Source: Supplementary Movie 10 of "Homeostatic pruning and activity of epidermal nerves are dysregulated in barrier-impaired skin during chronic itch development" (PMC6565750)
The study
The authors image the ear skin of living, isoflurane-anesthetised mice to see how sensory nerve endings in the epidermis behave relative to keratinocyte tight junctions as the epidermis turns over. They compare control mice with Spade mice (Jak1 mutant, barrier-impaired, a model of atopic dermatitis).

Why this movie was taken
It is a close-up of a small region of control epidermis, taken from a larger field, to follow nerve fibers and ZO-1 signal together. Red is Nav1.8-tdTomato, which labels the sensory nerve fibers. Green is ZO-1-Venus, a fluorescent fusion of a tight junction protein that outlines keratinocyte tight junctions. Single panel: a confocal 3D rendering in a white box, projection depth 13 µm. Scale bar 5 µm. The printed clock (h:mm:ss) runs from 0:00:00 to 3:12:00; the methods give one stack every 6 to 10 min, with the exact interval for this movie not stated.

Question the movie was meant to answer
Do the nerve fibers and the ZO-1 signal change over time, and if so, are their changes related in place and timing?

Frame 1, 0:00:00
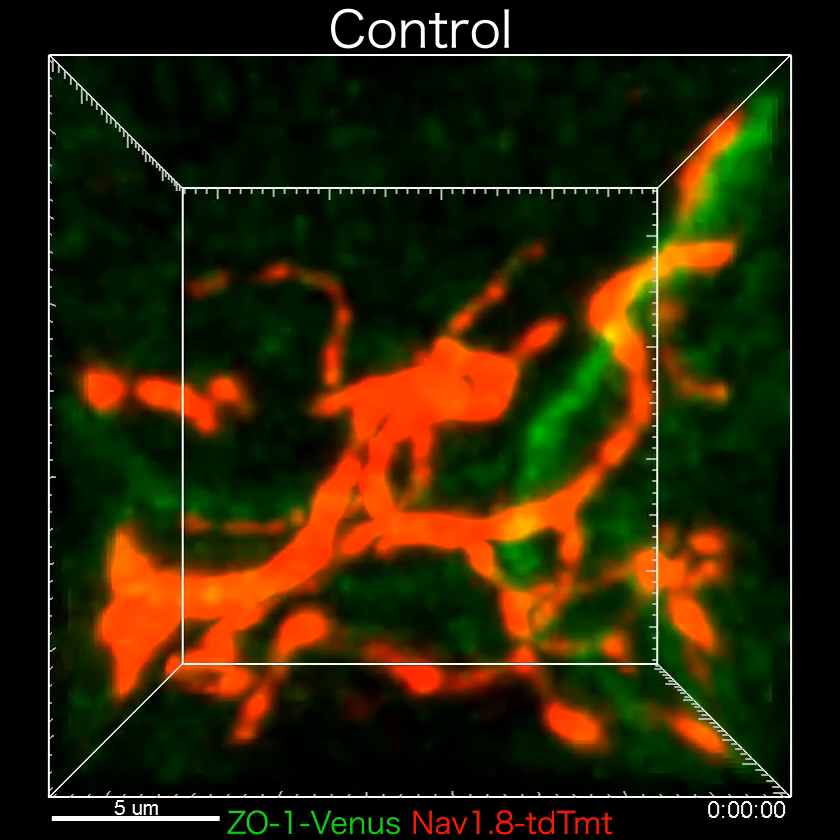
Sensory neurons with cell bodies in distant ganglia send Nav1.8-positive endings into the ear epidermis, where they branch among keratinocytes and detect noxious and itch-provoking stimuli. Keratinocytes below the cornified layer seal their borders with tight junctions, and ZO-1 is the scaffold that ties the junctional strands to actin. In healthy skin, endings generally lie beneath this seal. Keratinocytes keep moving outward, however, and each replacement cell must build its own junction before the old one is lost, so endings must keep adjusting to a moving barrier. The movie asks whether fiber remodelling coincides with ZO-1 changes at the same spot.

At the start, the arbor is well developed: a thick process divides into finer branches, some beaded as thin sensory axons often are, and one branch carries a broad swelling. ZO-1 is concentrated along a short stretch between that swelling and the neighbouring curved branch, probably part of one keratinocyte border, with more along the fiber farther up; elsewhere it is faint. Signals overlap at the bend of the curved branch and on the branch below, making these the places to watch, although overlap through 13 µm of depth does not prove contact. One time point cannot show whether fibers are growing or retracting, or junctions assembling.

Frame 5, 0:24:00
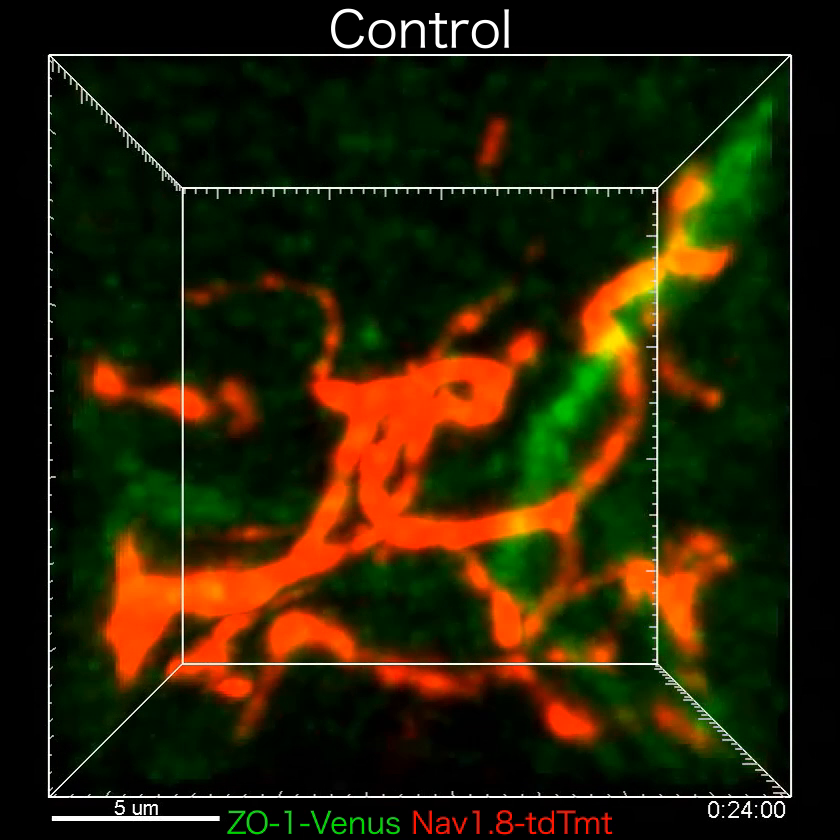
The sensory ending is remodelling its fine branches within minutes while its main trunk holds. Near the upper ZO-1-rich border, a fiber segment shortens stepwise by roughly 2 µm, and ZO-1 persists where it has withdrawn. The thin process above the swelling dims and breaks into fragments. Retraction with local cytoskeletal disassembly could explain both, although movement out of the imaged depth could too. The swelling's small gap widens into a clear loop, so my "broad swelling" is better read as closely packed or folded neurite than a solid varicosity.

The keratinocyte junction changes less. Its ZO-1 stretch between the loop and curved branch stays in place and becomes slightly broader, while overlap with Nav1.8-tdTomato at the bend strengthens late in the interval. The border may be tilting or gaining ZO-1 as the fiber shifts against it. One change is briefer: at 0:12 a compact ZO-1 spot brightens beside a notch in the fine branch below the crossing, then fades by 0:24. That branch thins but stays connected, so a passing ZO-1 spot need not sever a fiber. The loop also opens away from strong ZO-1, and no causal order is evident yet.

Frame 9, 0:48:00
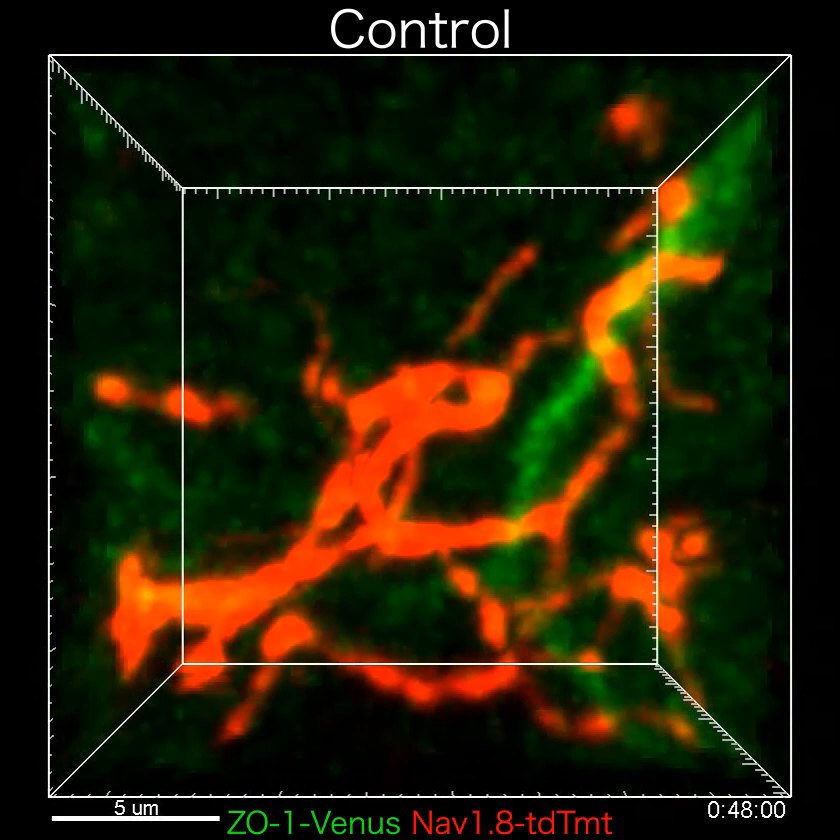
The sensory ending is pruning some fine branches while extending others, so the arbor turns over without a general withdrawal. The long curved branch leaving the loop's far side fades from its tip back toward its base until only a basal stump is clear, consistent with retraction, though drift out of the imaged depth could contribute. Above the loop, the process I described as fragmenting becomes continuous and longer, so that fragmentation did not lead to loss. The short stub beside the loop also reaches toward the ZO-1-rich bend late in the interval, probably by tip growth.

The keratinocyte border holds its position, but its ZO-1 band narrows and overlap at the bend weakens, so the earlier broadening and stronger overlap were not sustained. Tilting or junction compaction could explain this. Near the upper border, the terminal bead loses its link to the fiber while ZO-1 persists. The clearest pruning lies away from strong ZO-1, so junction change is not needed for every retraction.

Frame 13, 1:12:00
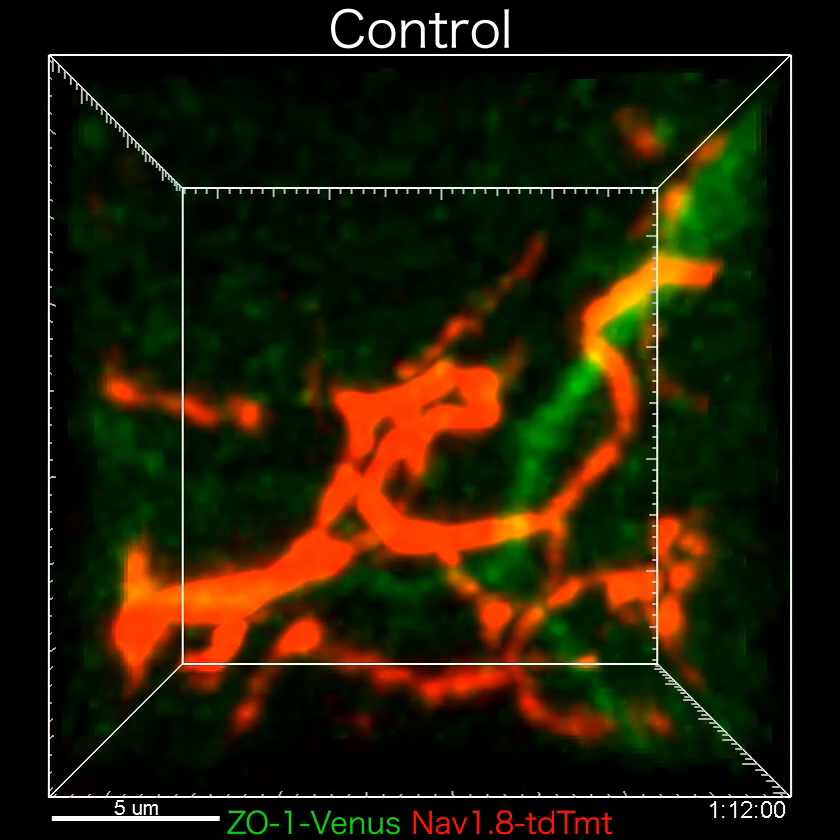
The sensory ending keeps reworking its fine contacts, now including a brief approach to the keratinocyte border. The stub beside the loop reaches nearly to the ZO-1-rich bend by 0:54–1:00, then shrinks to a faint remnant by 1:12, suggesting a transient probe. The basal stump on the loop's far side has almost disappeared, supporting retraction, and the strand inside the loop's curve breaks up, leaving a short spur. The direct link from trunk to curved branch thins almost to a break while the neighbouring limb persists, so the arbor may be changing which branch feeds it.

The keratinocyte border stays put: its ZO-1 stands out as the probe arrives and is broader and dimmer after it withdraws, a suggestive but single coincidence. Overlap on the branch below strengthens. Near the upper border, the fiber re-extends along persisting ZO-1 and then becomes beaded, so the earlier shortening was reversible. Faint ZO-1 beneath the trunk from 1:00 could be a junction assembling or moving into depth.

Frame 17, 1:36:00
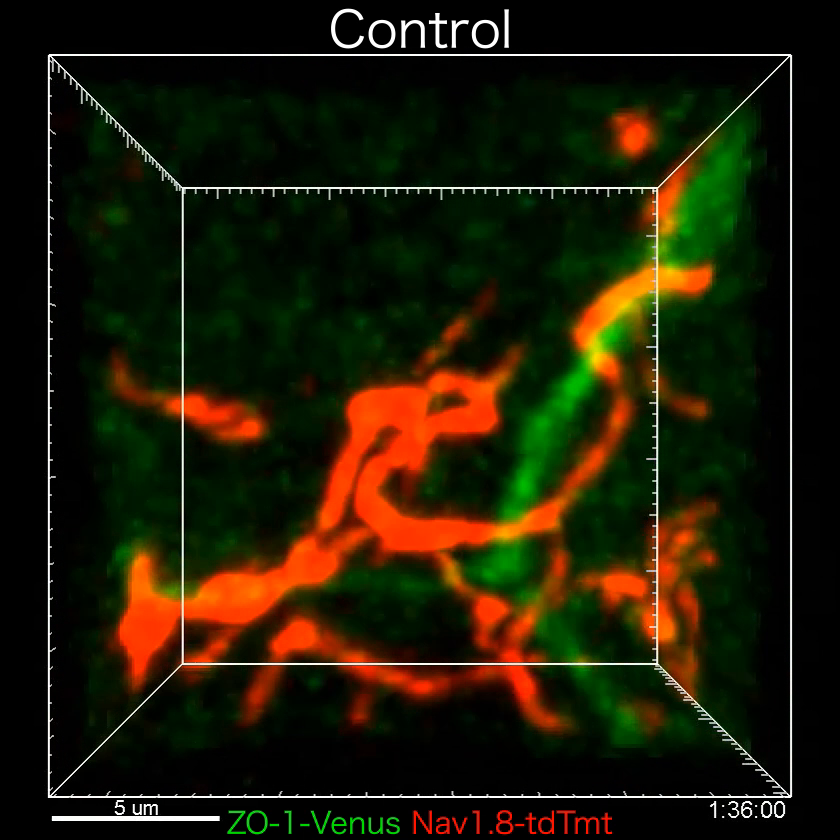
The keratinocyte border now strengthens along a longer path while the nerve branches beside it keep turning over. From about 1:24, the ZO-1 stretch sharpens between the bend and the branch below, and a patch just beyond that branch brightens steadily. By 1:36, it lines up with ZO-1 continuing away below and with the faint band beneath the trunk, as if keratinocyte borders meet there. This probably reflects junction assembly or compaction, though a border moving into depth could look similar.

The curved branch still crosses this border, but it looks thinner by 1:36 and narrows at the bend. Nearby, the side link to the beaded cluster thins from 1:18 and is open at the end, so fiber thinning and ZO-1 gain share place and approximate timing; neither is shown to cause the other.

Away from the border, the process above the loop shortens to a stub by 1:24, then faintly re-extends. The stub beside the loop grows toward the bend again, so probing there recurs.

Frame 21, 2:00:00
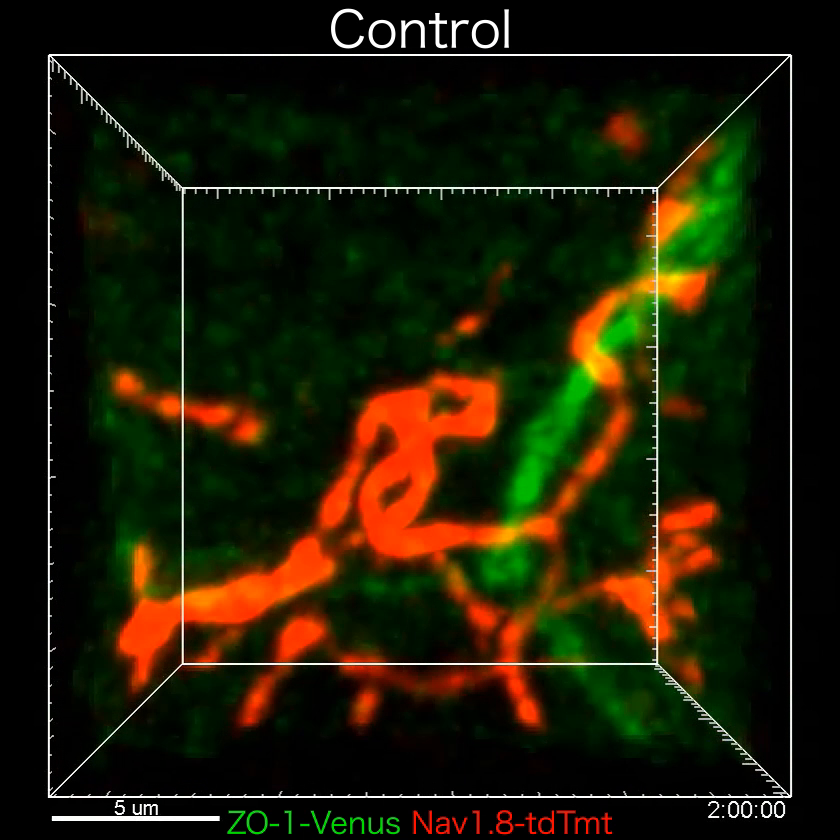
The sensory ending is rebuilding connections it had recently lost, so these breaks are not committed pruning. The spur inside the loop's curve regrows, touches the opposite side by 1:42, opens again, and closes a second ring by 2:00. Meanwhile the direct trunk link breaks down to a remnant and the neighbouring limb thins, so the regrown strand may be a replacement route. Process turnover continues: the one above the loop reaches its longest at 1:48, then fragments, and the stub nearest the ZO-1-rich bend withdraws, ending a second probe.

The keratinocyte border keeps its place while ZO-1 brightens between the bend and the crossing branch, probably through compaction or recruitment. The three-way meeting I proposed still holds: the arm beneath the trunk dims modestly after 1:42 but remains a line, and the lower border stays as bright as at 1:36. The side link to the cluster also re-forms and the bend thickens again while ZO-1 stays strong, weakening my suggestion that ZO-1 gain accompanies fiber loss, although the fine branch beside the lower patch does thin.

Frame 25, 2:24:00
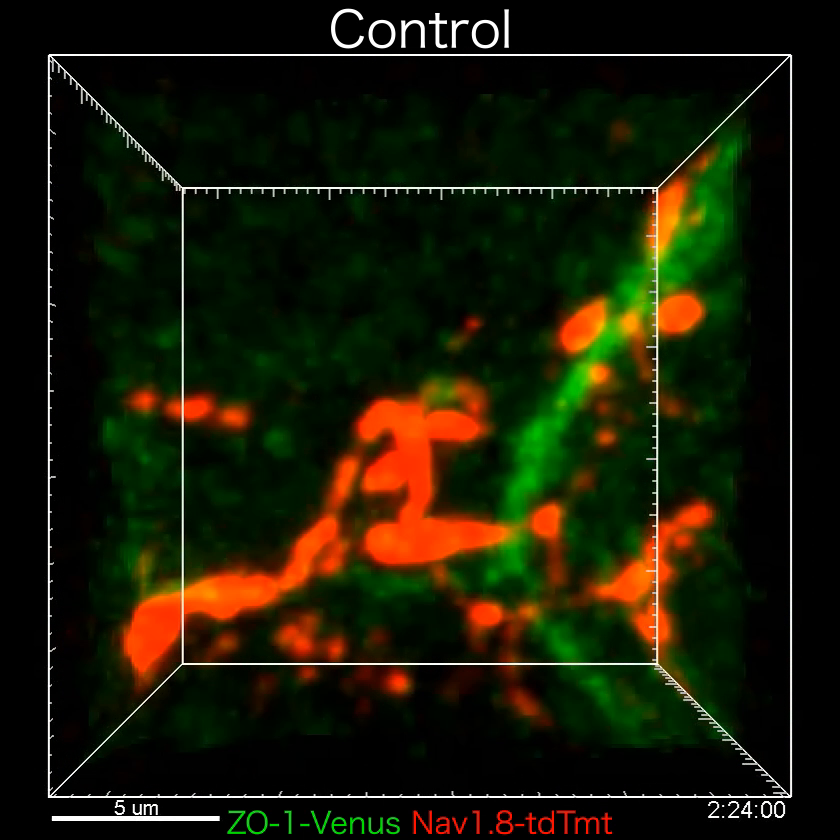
The sensory ending abruptly breaks up, its largest change so far, and ZO-1 appears at one of the failing sites. Until 2:18 the curved branch stays connected, apart from a notched bend at 2:12 that re-forms. By 2:24 it has collapsed into separate rounded beads, and the branch crossing the keratinocyte border is cut to a thread where it meets ZO-1. Away from that border, the loop's outer curve is opening, and a diffuse ZO-1 patch now occupies the place where Nav1.8-tdTomato is fading. ZO-1 may be gathering where the fiber is being cut. Pearling probably reflects rapid cytoskeletal failure, perhaps calcium-driven. Drift in depth is a weaker explanation because the border's ZO-1 stays in place, running as a continuous line between the beads.

Two breaks fall at the border without a clear ZO-1 surge there beforehand. Finer branches below the trunk and the distant side process also fragment. In wider views of this recording (Supplementary Movies 5 and 6), fibers across tens of micrometres bead at about the same time while those elsewhere stay smooth, so the trigger is probably regional. The trunk survives, and the strand inside the loop joins the lower limb as the outer curve opens, supporting the replacement route. Given earlier rejoining, permanent pruning is not yet established.

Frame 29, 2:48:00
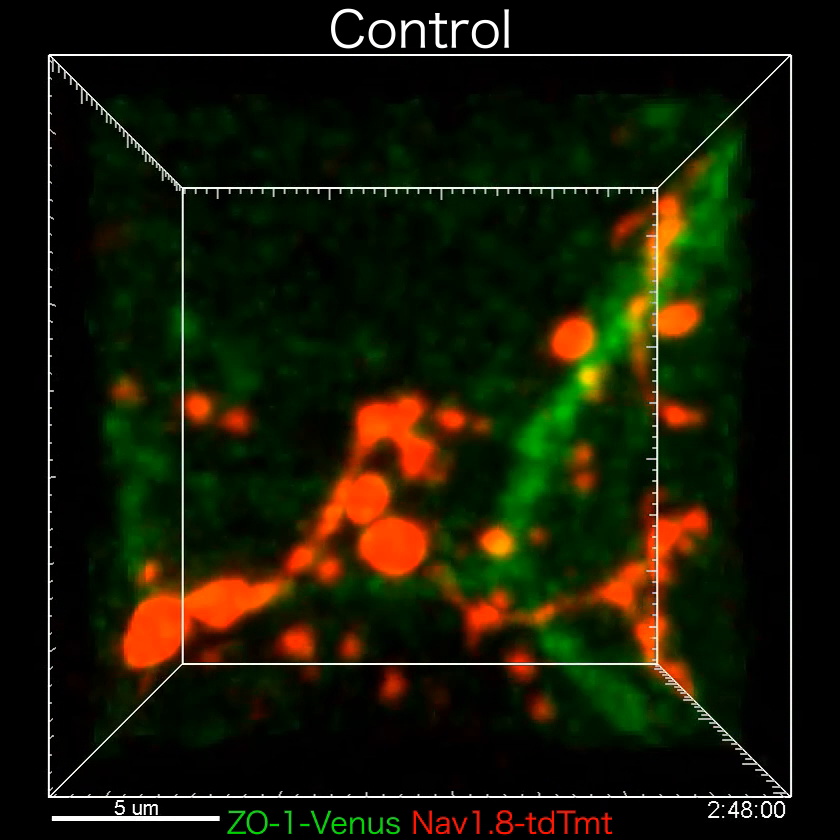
The sensory ending's breakup does not heal, and a ZO-1 punctum flares where the loop has given way. At 2:30 the diffuse patch condenses into a spot about 0.8 µm across, in the gap between the loop's crown and a detached bead on its outer side, well away from the keratinocyte border. It is almost gone by 2:36 while the gap stays open. Extra ZO-1 also overlaps the near-side stump's tip, only at 2:30. The outer curve was already fading at 2:24, so the punctum accompanies the cut rather than clearly preceding it. It may be a keratinocyte contact briefly closing around or behind the fiber.

By 2:30 the thread across the border has parted. The stump rounds into a ball about 2 µm wide by 2:36, and the far-side bead shifts roughly 1.5 µm onto and then to the near edge of the border. The loop breaks up by 2:42; by 2:48 its trunk link is beaded and the trunk pinched. Rounding probably reflects lost cytoskeletal support, with membrane tension pulling pieces into spheres. The strand I called a replacement route detaches, so that route failed.

The border's ZO-1 stays continuous, so junction disassembly does not explain the loss. A thin fiber across the lower border becomes continuous again, so crossing alone does not doom a fiber. Simple dying back from the border is unlikely, because distant branches fragmented simultaneously.

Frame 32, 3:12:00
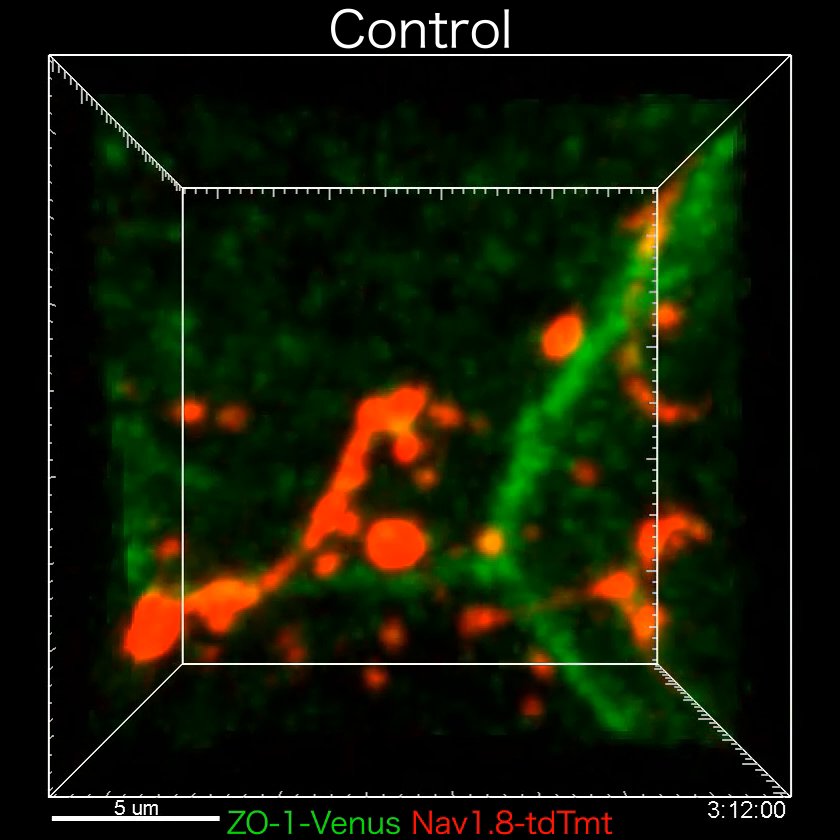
The keratinocytes' three-way junction sharpens while much of the severed ending remains in pieces. Its arms were already in place. ZO-1 now gathers by 2:54 beside the bead left near the branch's former crossing, spreads there by 3:00, and by 3:12 fills the gap toward the lower border, which is about 1.5 times as bright as at the start. Assembly or compaction is probable, though a border moving into depth could contribute.

The thin fiber across the lower border is continuous at 2:54, then dims at the crossing as ZO-1 fills in, so its earlier reconnection is weaker evidence that crossing fibers survive. The arbor is not dying back uniformly: the beaded link above the trunk becomes a thicker, continuous shaft, apparently absorbing the smaller bead beside it, whereas the trunk's neck stays pinched at little more than half its 2:18 width. The 2 µm ball overlaps that bead at 2:54–3:00 but stands apart by 3:12. A curved fiber beyond the upper border also becomes more continuous.

No punctum returns at the loop's cut, and the outer curve does not regrow, so this loss now looks like lasting pruning within the recording. ZO-1 overlaps the shrunken crown at 3:12, too late in the movie to follow. Fiber loss and junction strengthening coincide in places, but neither is shown to cause the other.

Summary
Nav1.8-positive sensory endings branch among keratinocytes, whose ZO-1-scaffolded tight junctions are rebuilt as cells move outward; in mouse ear, a new junction forms beneath the old one before that is lost [PMC5127639]. For about two hours, this control ending turned over fine branches reversibly. Tips extended and withdrew, including two probes toward the ZO-1-rich bend, and broken links re-formed by 2:00. Nav1.8-positive area nevertheless fell by about 37% by 2:18, from thinning and perhaps bleaching. The curved branch kept crossing the keratinocyte border while ZO-1 there strengthened from about 1:24, and a three-way meeting was visible by 1:36.

Between 2:18 and 2:24, the curved branch collapsed into beads and thinned to a thread at its lower crossing, which parted by 2:30. As the loop's outer curve opened, a ZO-1 patch appeared there at 2:24, condensed into a punctum about 0.8 µm wide at 2:30, and was almost gone by 2:36. The near-side stump rounded into a ball by 2:36, and the loop broke up by 2:48. The trunk survived with a pinched neck, while the link above it became continuous again. By 3:12 the three-way junction was sharper. Fiber collapse probably reflects cytoskeletal failure, whose trigger is unknown.

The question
Yes, both components change, and at one site they are closely related. The loop's outer curve is cut where and when a transient ZO-1 punctum forms, away from the established border (2:24–2:36). The fiber is already fading when the patch appears, so at six-minute sampling the punctum accompanies the cut and is not shown to cause it. Other breaks fall where fibers cross the border (2:24–2:30), without a clear ZO-1 surge there. Steady border strengthening is only loosely timed with loss, since crossings persist for an hour after 1:24. Many branches away from visible ZO-1 also fragment, and wider views of this recording (Supplementary Movies 5 and 6) show neighbouring fibers over tens of micrometres beading together while others stay smooth. A regional trigger is therefore likely, and uniform imaging damage less so. Projection through 13 µm cannot prove contact.

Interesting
1. A ZO-1 punctum flares for about 12 minutes at a cut fiber. Keratinocytes may briefly build a junctional contact around or behind it. Confidence is high for the flare, low for the mechanism. A weaker spot beside a fine branch at 0:12 did not sever it, and Supplementary Movie 11 is described as a similar accumulation without pruning in Spade skin, so such puncta may not suffice. Image faster with claudin or tricellular-junction markers, and perturb keratinocyte junctions.

2. The ending switches from repairable breaks (2:00) to lasting fragmentation (after 2:24), together with neighbouring fibers. A calcium rise could be responsible: the study's Supplementary Movie 12 is described as showing local calcium increases in pruned endings, and in cultured sensory axons SARM1 activity leads to calcium influx before fragmentation [PMC8612704]. The change is clear, its mechanism here speculative. Image calcium with ZO-1 in the same fibers, test SARM1-deficient mice, and vary laser exposure.

3. Severed pieces become smooth spheres, and the 2 µm ball persists from 2:36 to 3:12. They may have resealed and await clearance; in adult zebrafish skin, Langerhans cells rather than keratinocytes engulf most axon debris [PMC10110399]. Confidence is high for persistence, low for fate. Photobleaching could test whether pieces are isolated; longer imaging with membrane and Langerhans-cell labels could show who clears them.

